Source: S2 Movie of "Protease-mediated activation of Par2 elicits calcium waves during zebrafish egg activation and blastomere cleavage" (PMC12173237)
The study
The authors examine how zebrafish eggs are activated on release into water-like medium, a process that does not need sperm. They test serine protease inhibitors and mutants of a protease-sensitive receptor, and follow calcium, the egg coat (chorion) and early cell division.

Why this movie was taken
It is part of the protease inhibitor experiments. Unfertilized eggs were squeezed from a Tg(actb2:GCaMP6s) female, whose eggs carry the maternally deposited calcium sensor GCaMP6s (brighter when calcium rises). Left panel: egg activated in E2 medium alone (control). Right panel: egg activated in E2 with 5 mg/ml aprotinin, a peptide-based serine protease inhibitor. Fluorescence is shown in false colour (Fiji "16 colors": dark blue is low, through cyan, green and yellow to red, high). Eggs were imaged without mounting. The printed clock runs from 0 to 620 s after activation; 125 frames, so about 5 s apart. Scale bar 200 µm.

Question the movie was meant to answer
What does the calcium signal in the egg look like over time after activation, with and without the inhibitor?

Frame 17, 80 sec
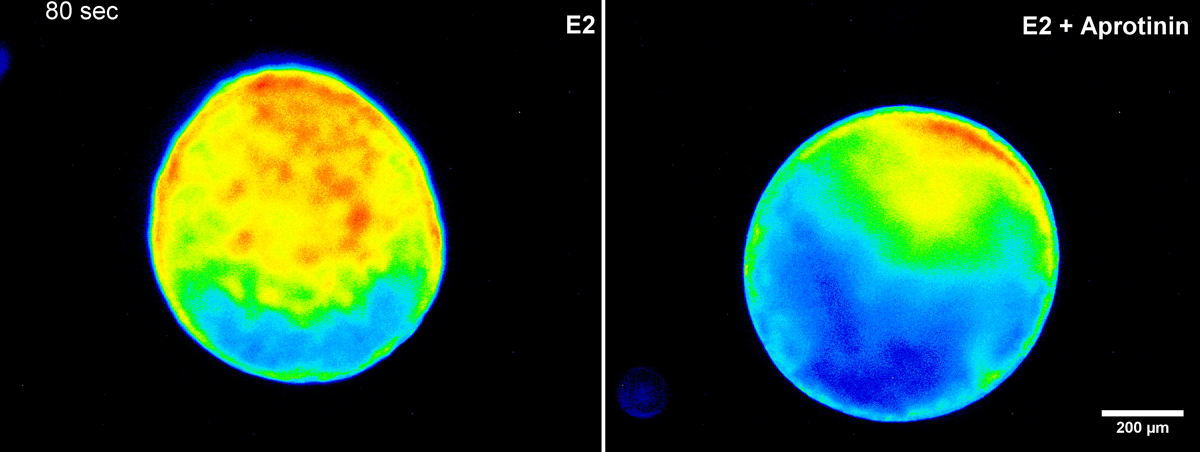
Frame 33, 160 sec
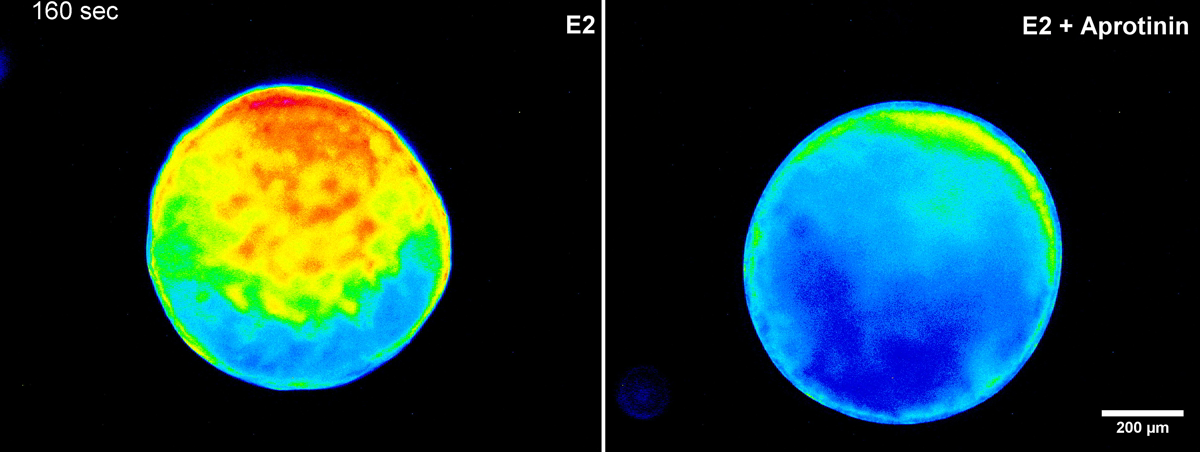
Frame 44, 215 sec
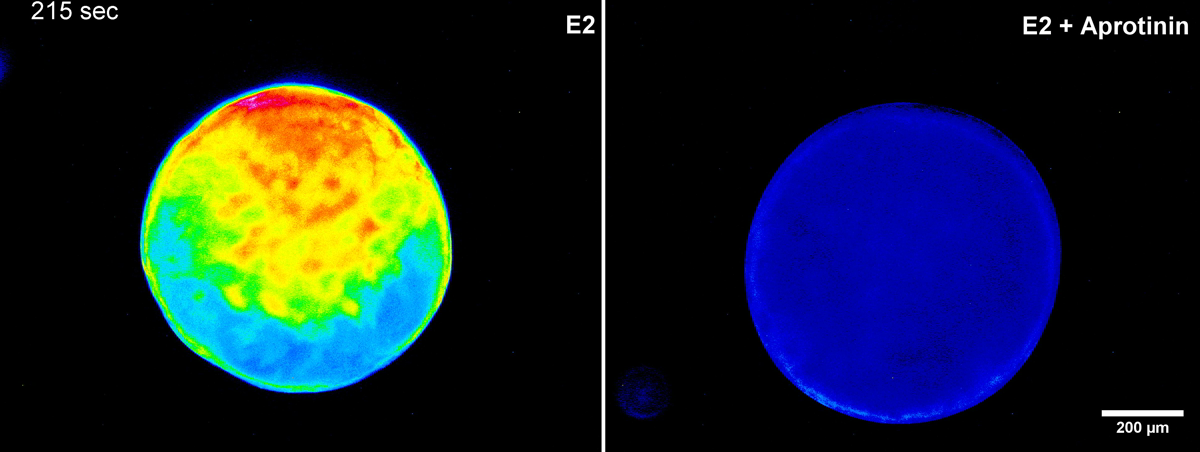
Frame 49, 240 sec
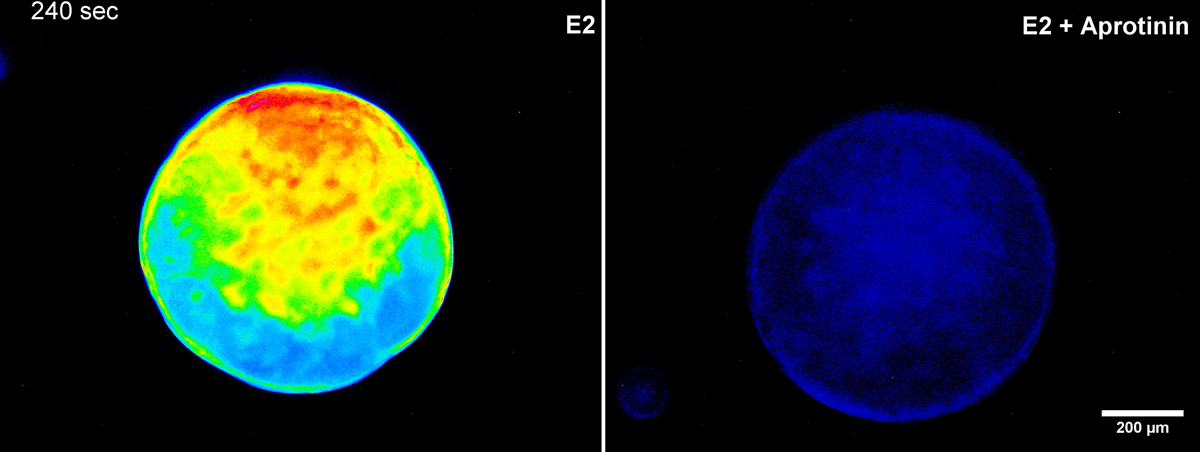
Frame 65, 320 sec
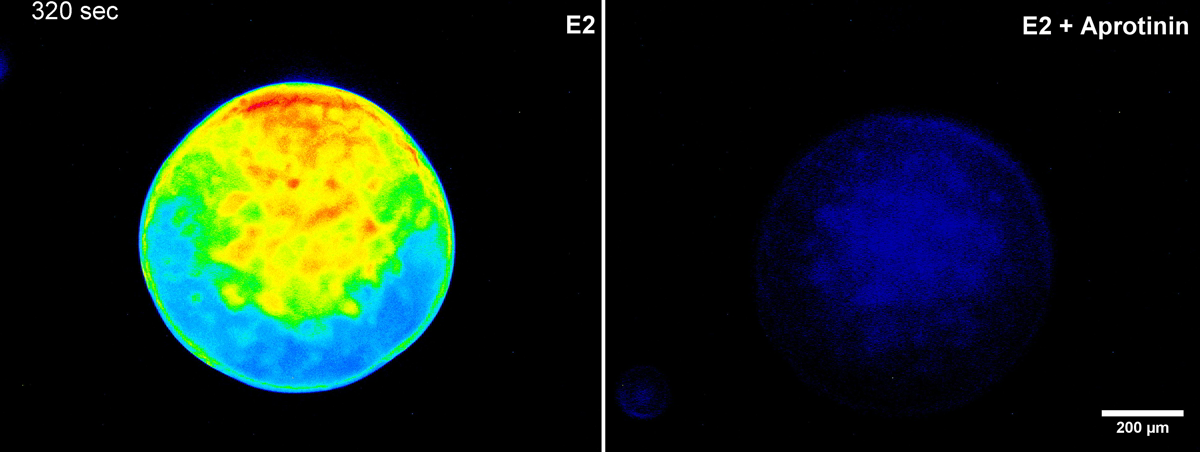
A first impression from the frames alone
Calcium shutdown is ordered in space, ending at the cortex opposite the first arc. In the frames, the arc and interior empty first. At about 190 s a ring of cortex remains, at 210 s only the sides nearest the antipode, and at 215 s mainly the antipode, which fades by about 265-280 s. This resembles a recovery wave that follows the order of activation, although the antipodal cortex showed only a modest rise. It hints that a weak cortical wave did cross the whole egg while strong interior release did not, so the inhibitor may affect depth and amplitude more than cortical spread.

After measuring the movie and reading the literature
Calcium fades across one inhibited egg in order
In one zebrafish egg treated with a protease inhibitor, the calcium signal faded first on its brightest side and about 40 seconds later at the opposite edge, an order that some untreated eggs also show.

When a zebrafish egg meets water, calcium rises as a wave and later falls. The first reader noticed that in the aprotinin egg the fall is ordered: the bright arc empties first, the opposite rim last.

Two limits come first. The initial rise across the rim had already happened at clock 0, so whether shut-off follows the order of activation could not be tested. And the regions that fade first are also those that rose most; distance and brightness are nearly collinear here, so I could not show that position matters by itself.

The order is real in the one aprotinin egg available. With the palette converted back to levels, half-decay runs from 180 s at the arc to 222 s opposite, on both flanks, with scatter of 0.3 s between neighbouring angles. The arc starts brighter and ends darker. The reader's refuting case fails: normalised curves are not simultaneous, and the antipode has the lowest floor. Drift, black-point clipping and reference frame do not remove the order. Decay constants are similar around the rim, so it is mainly a delay.

Repetition is partial. In 3 of 3 other reduced-calcium eggs the bright side falls earlier once normalised, but it goes dark first in absolute brightness in only 1 of 3 (severe par2a) and is reversed in 2 of 3. The order is also not special to the inhibitor: in 3 of 4 control eggs, rim that peaks later falls later; the fourth shows the reverse.

The whole rim was raised in this egg, compatible with a weak signal that had spread everywhere. The claim about depth is not supported: a widefield view cannot separate cortex from interior, and near the antipode both fade together (208 and 209 s).

The paper reports shorter, weaker transients and a muted, brief wave that propagates poorly. Figs 1, 3, 5 and S1 show stills, whole-egg means and areas; regional shut-off is not described in what I read. The nearest other result opened, in Drosophila, has an incomplete wave retracting to its origin, the opposite direction. The medaka classic could not be opened.

Verdict: a real, well-measured gradient in one egg. The ordinary trailing edge of a weak transient (about 50%) and a fixed regional gradient (about 45%) remain nearly level. Raw movies of several oriented aprotinin eggs, filmed from before activation, would decide.

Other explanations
1) A fixed regional gradient with no travelling event (more release, then earlier depletion or inactivation; cytoplasm thickness; pumps), 45%. For: t50 follows local peak brightness in all four reduced eggs (r=-0.88 to -0.95), and given distance the partial is -0.42 to -0.91. Rotation nulls do not separate distance from brightness in 3 of 4 eggs for t50 (0.21-0.43), and for t20 in aprotinin the null is 0.15. Against: aprotinin t50 beats its rotation null (0 of 61); in benzamidine 47 brightness-matched pairs have the far side later by 14.6 s (100%); in mild par2a only 61% of 82 pairs at t50 and 12% at t20. Overlapping angles, so these are descriptive.
2) Simultaneous decay with more sensor or a higher floor at the antipode (the reader's refuting case), under 3%: the antipode has the lowest floor, and normalised curves stay shifted.
3) Display clipping, palette, drift or focus, about 2%: a clipped black level shortens antipodal times, against the effect.
4) A late second transient at the antipode: no second rise in its trace.

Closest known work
PMC12173237 (source, passages and figures opened): the nearest. Same egg; reduced amplitude, duration and propagation. Left as new: only the spatial order of decay, in one aprotinin egg.
PMC4400597 (opened, Drosophila): wave, then a slower recovery phase; with cytochalasin-D the posterior wave fails to cross and retracts to the posterior. Also an incomplete wave ending early, but ending at its origin, whereas here the bright side ends first.
PMC12176225 (opened, commentary): the Par2 calcium rise reaches the antipode within 1 min; no shut-off order found.
PMC7574550 (opened, review): single calcium waves crossing medaka, frog and sea urchin eggs.
PMC4227238 (opened, Xenopus review): animal-to-vegetal wave of about 10 um/s, baseline in about 20 min.
PMC7252351 (opened, Drosophila PLC): reduced PLC lowers wave incidence, not speed.
PMC2109987 (Gilkey 1978, medaka) was unavailable; from memory only, its wave is a band whose rear recovers first. Lee 1999 and Sharma & Kinsey 2008 (zebrafish) were not read.

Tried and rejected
Sensor abundance or high antipodal floor: rejected. Floor clipping: rejected by shifts of -10 to -30. Arc glare: rejected for the plateau; the halo was black-clipped and uninformative, and part of the early antipodal rise (r=0.61 with the arc over 70 s) could still be glare. Drift: negligible. Depth difference: none at matched position near the antipode. Distance independent of brightness: not established; partial correlations and rotation nulls are mixed, and in mild par2a t20 it goes the other way (partial -0.66). Onset compared with shut-off: only 8 usable angles in benzamidine, partial -0.12 in severe par2a, 0.76 in mild. Specific to the inhibitor: rejected, as 3 of 4 controls show later-peaking, later-falling rim; control eggs drift 15-53 px and 31-42% of rim angles saturate in three of them.

